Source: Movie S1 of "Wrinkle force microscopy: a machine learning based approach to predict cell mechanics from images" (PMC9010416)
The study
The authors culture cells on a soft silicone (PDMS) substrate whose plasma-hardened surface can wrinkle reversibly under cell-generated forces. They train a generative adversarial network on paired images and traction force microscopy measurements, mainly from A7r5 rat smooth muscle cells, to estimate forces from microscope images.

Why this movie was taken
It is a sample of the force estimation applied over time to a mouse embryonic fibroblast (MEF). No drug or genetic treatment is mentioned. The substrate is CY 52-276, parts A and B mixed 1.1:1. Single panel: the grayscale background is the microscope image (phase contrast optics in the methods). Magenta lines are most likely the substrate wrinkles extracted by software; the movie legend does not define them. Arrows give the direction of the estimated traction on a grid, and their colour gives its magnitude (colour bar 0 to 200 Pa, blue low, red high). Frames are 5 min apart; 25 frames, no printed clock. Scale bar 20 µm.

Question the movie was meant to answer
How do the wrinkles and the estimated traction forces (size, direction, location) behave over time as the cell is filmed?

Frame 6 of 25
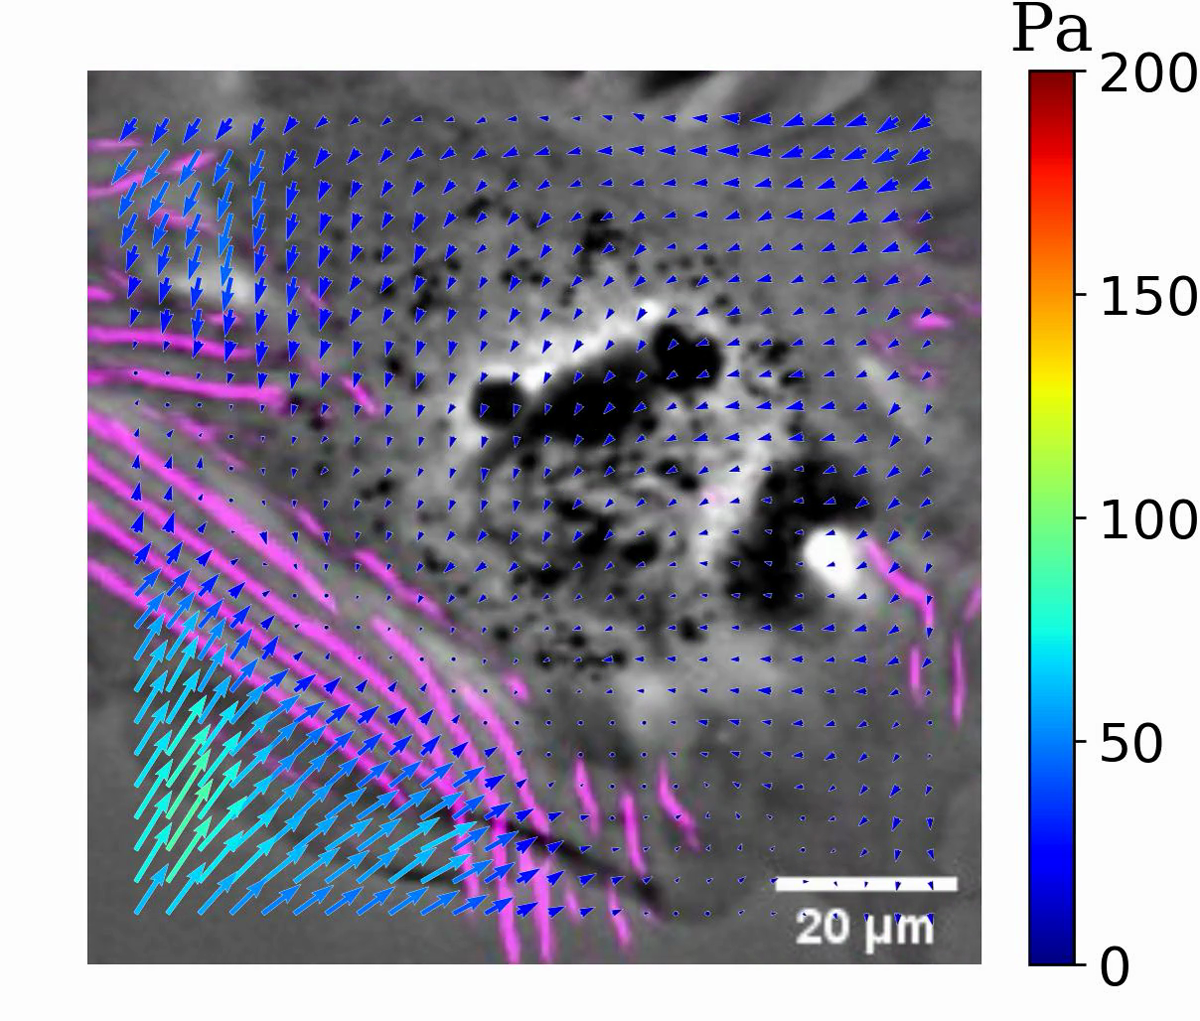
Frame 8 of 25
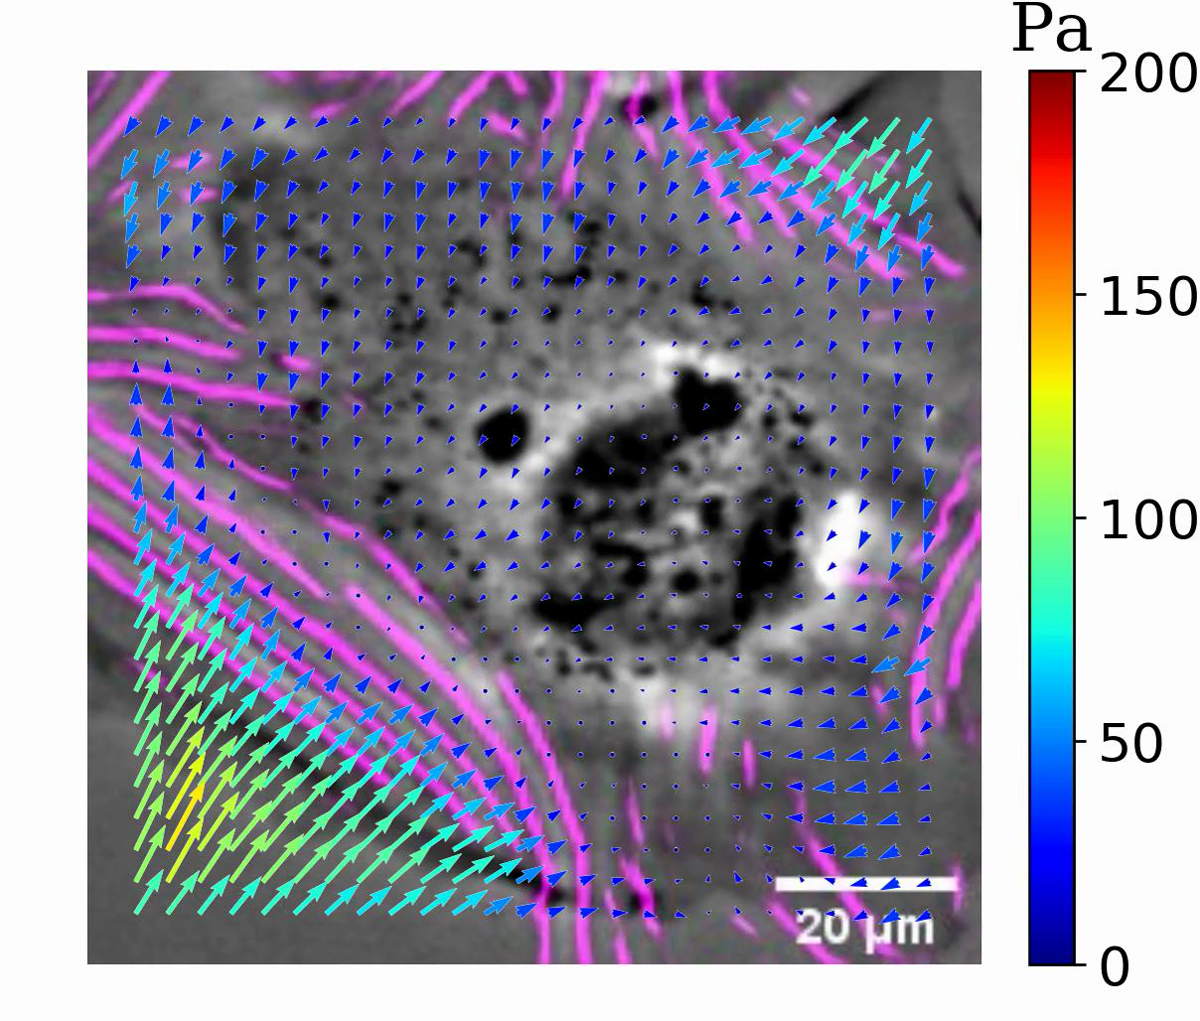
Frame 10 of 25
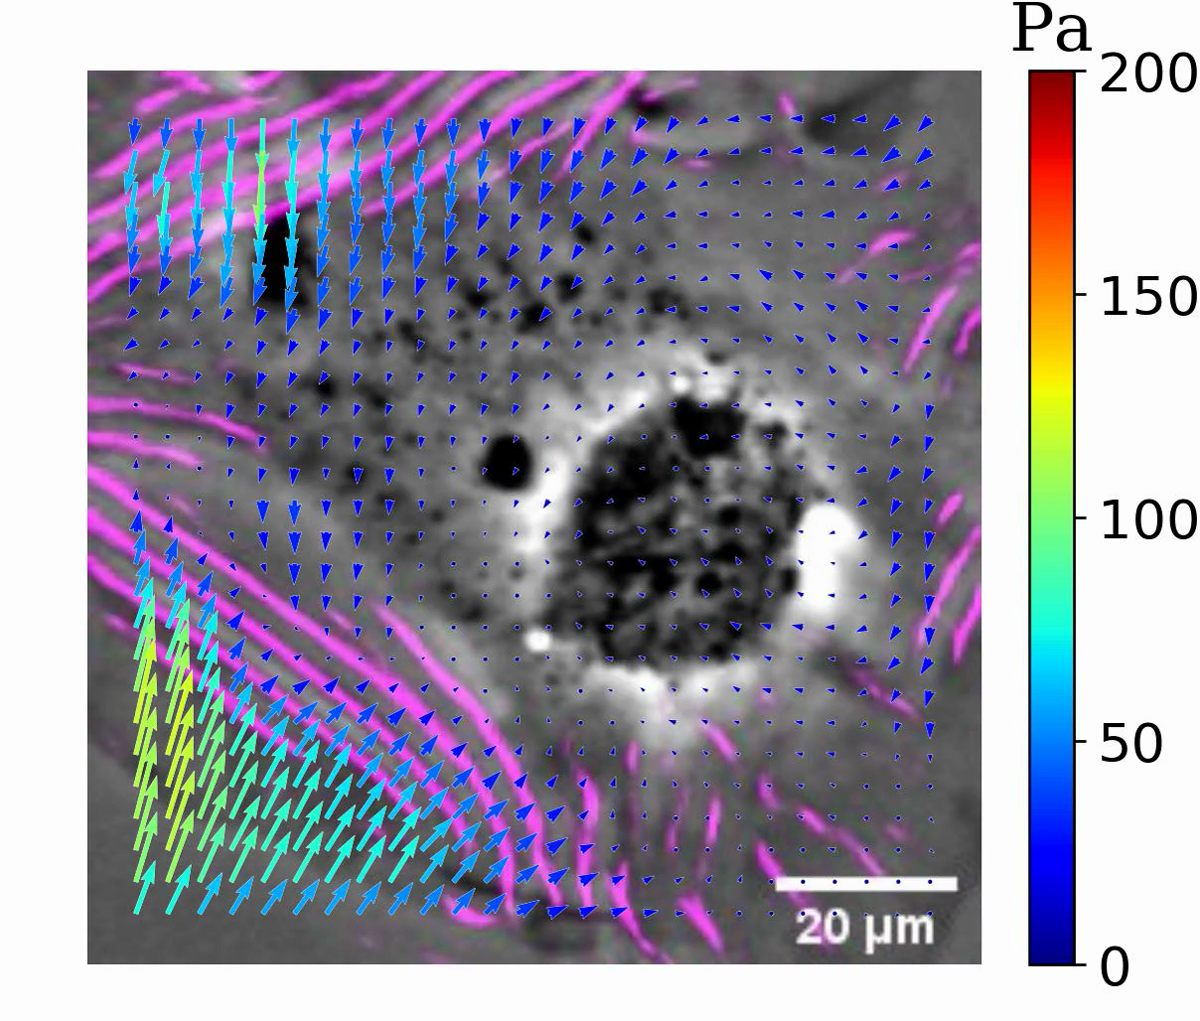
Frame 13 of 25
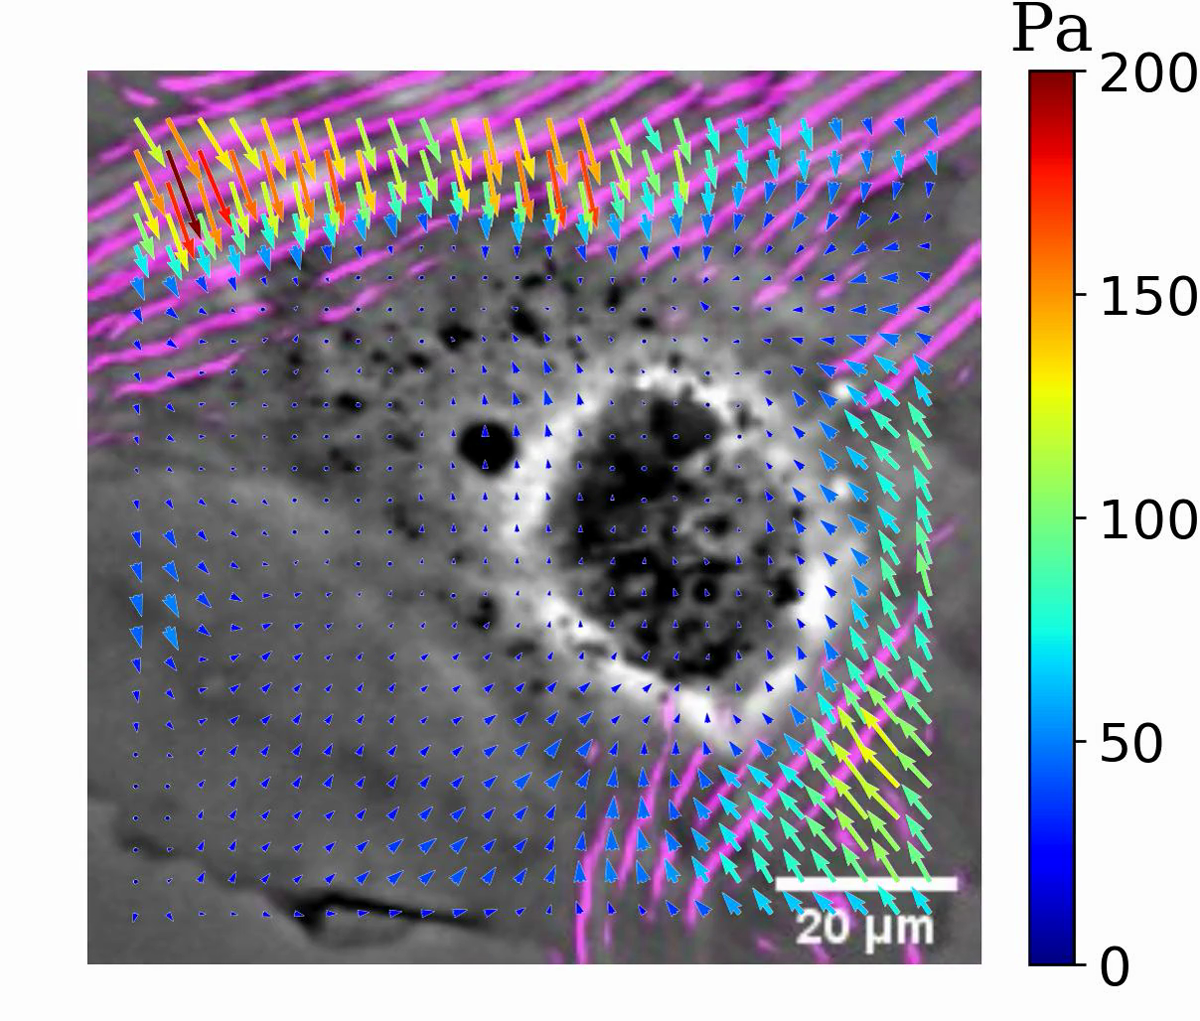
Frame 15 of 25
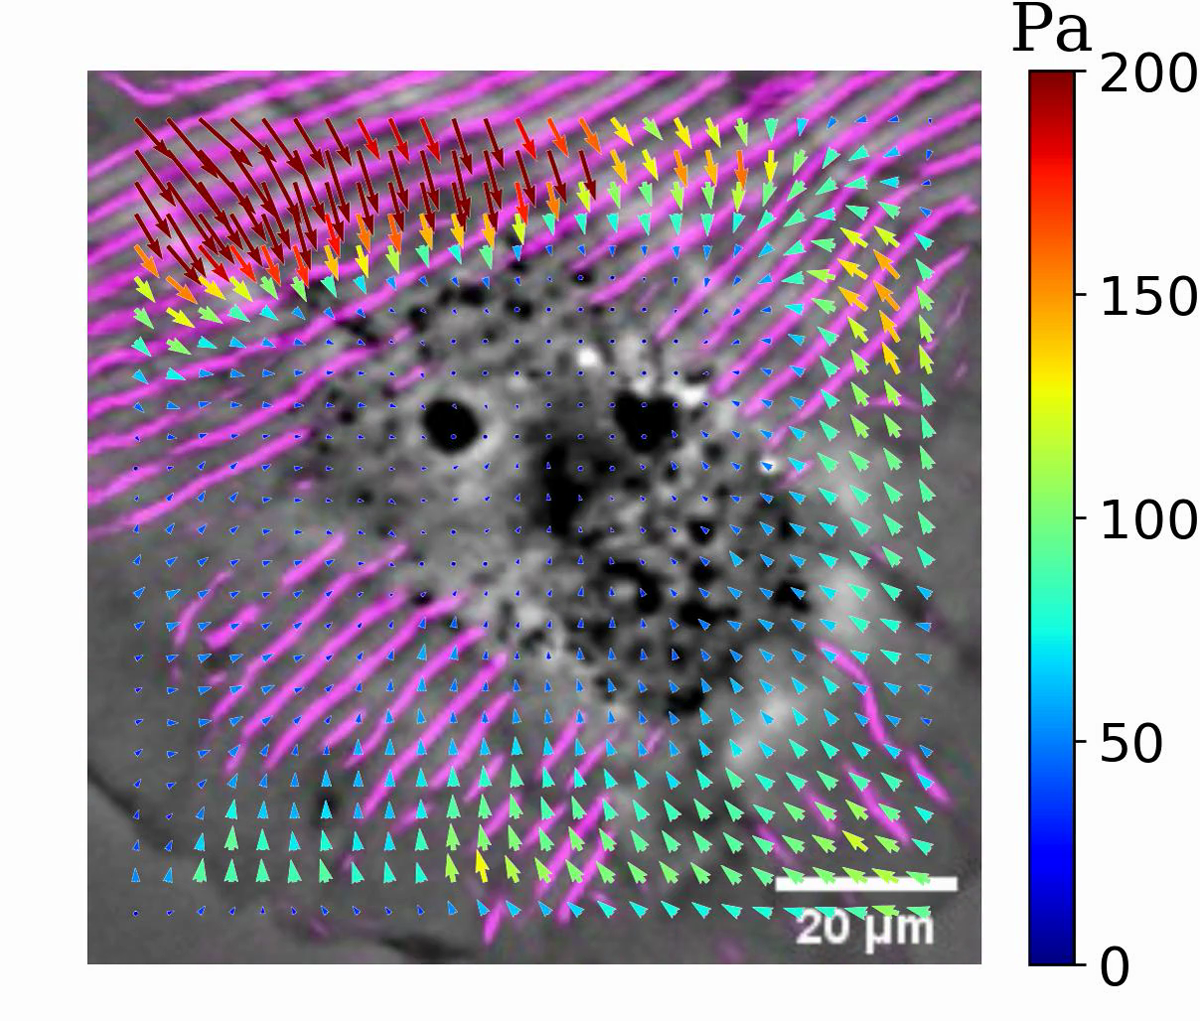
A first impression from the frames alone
Estimated traction surges while the folds that should report it are shrinking. Frames: between frames 11 and 12 the marked folds at the anchor shorten and lose their lower part, yet the arrows jump from about 120 Pa to the ceiling and turn nearly parallel to the arrows at the upper end, no longer crossing the remaining oblique folds at right angles. Inference: either a real last rise precedes failure, or the network assigns force from context far from the site, for example to oppose the strong upper-end pull. This decides whether 'peak before collapse' is biology or an estimation artefact.

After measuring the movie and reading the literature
Force jump beside vanishing wrinkles: probably estimation error
In one frame of one movie, software reports a sudden jump in a fibroblast's pull at the image border while wrinkles farther along the same flank disappear; the jump and the wrinkle loss are in different places, and an estimation error at the border is the more likely, but untested, cause.

Neither deciding test could be run: the network was not available to rerun with distant folds masked, and there are no bead data. What follows is one event in one cell.

As this fibroblast's strongest pull moves from its lower-left flank to its upper edge, the flank shows a one-frame peak. From frame 11 to 12 the estimate rises from 124 Pa to the 200 Pa ceiling, while marked folds in the flank shorten by 41%. Next frame, no folds remain there and the maximum is 52 Pa.

The title of the finding joins two events in different places. In the three outermost columns, traction rises from 77 to 122 Pa and fold length is unchanged (313 to 338 px). In columns 7-13, folds fall by 78% (693 to 153 px) and traction is unchanged (28 to 29 Pa). In neither place does force surge over shrinking folds. In both, force and local folds fail to change together. The arrows also turn to 29 degrees off the fold normal, the largest misfit of frames 1-12, though 19-20 degrees occurs earlier.

An error at the border is my preferred reading, at 55%. The jump is confined to the border, lasts one frame and has an odd direction. Axes are predicted separately and stored on an arctangent scale, on which 120 to 200 Pa is about 12 of 255 levels. Even so, the jump ranks third of 24 rises on that scale. The paper reports larger errors at edges and shows a false edge patch in Fig. 5c.

Much evidence does not favour this reading. Distant folds do not predict regional traction in this movie (p 0.19) or S4 (p 0.14), though they do in S2 and S3. Top and bottom forces nearly match in frame 12, but real cells balance too. Average magnitude error is fairly low in this corner, and the network usually underestimates large forces (Fig. 6a). Bead data show strong traction beyond the last fold (Fig. 2c). Whole-image estimates follow total folds well (rho 0.83-0.97). A real brief rise therefore keeps about 30%.

The other three movies gave no clear repeat: 1 weak case in 26 steps with strong fold loss. The cell edge seems to spread outward in 5 of 6 columns, with noisy tracking, so anchor failure is not shown.

Untested: the cause. Practical message: a single border frame at a saturated colour should not be read as a force peak before collapse.

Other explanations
Real brief rise near the border, about 30%. For: folds beside the hot columns persist; the top pull rises too; bead data allow high traction beyond the last fold. Against: one frame only, 29 deg off the fold normal, and total loss of folds by the next frame. 
Real force centred outside the crop (same cell or a neighbour), about 10%: hot columns are at the border; not testable. 
Folds missed by the marking software, about 5%: grey image also looks smooth where they vanish (by eye). 
Arrow display scaling: rejected, colour shows the jump.
On 'failure' of an anchor: the dark cell edge lies farther out in frame 13 than 11 in 5 of 6 columns sampled, but the tracking is noisy. That suggests spreading, not snapping back; not established.

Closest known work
Nearest: PMC9010416 (opened, source): same network, reports edge and average errors from still images; what is left is one time-lapse example where the estimate and the folds do not change together. PMC10153286 (opened, passages): GAN traction maps of monolayers from outlines; no wrinkles or this mismatch in passages read. PMC8942371 (opened, passages): Rac1, traction and protrusion/retraction with beads; no wrinkles, other cells. PMC12251289 (abstract only): uncertainty in bead-based traction.

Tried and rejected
Template decoding of each arrow was unreliable where arrows overlap; signed net forces not used. A check gave no output. My first version stated that folds were lost in columns 4-13 without measuring it; measured in a check (true for 7-13, partly for 3-6). It also put the artefact at 80% and used the pooled context effect and top/bottom match as support; the per-movie test and the control frames do not bear this out for S1, so I lowered it to 55%. Whole-image estimate follows total fold length well (rho 0.83-0.97 in 4 movies), so the estimator is not generally detached from folds. On the arctan scale the left-column jump is still 3rd largest rise of 24, so coding does not explain it away.

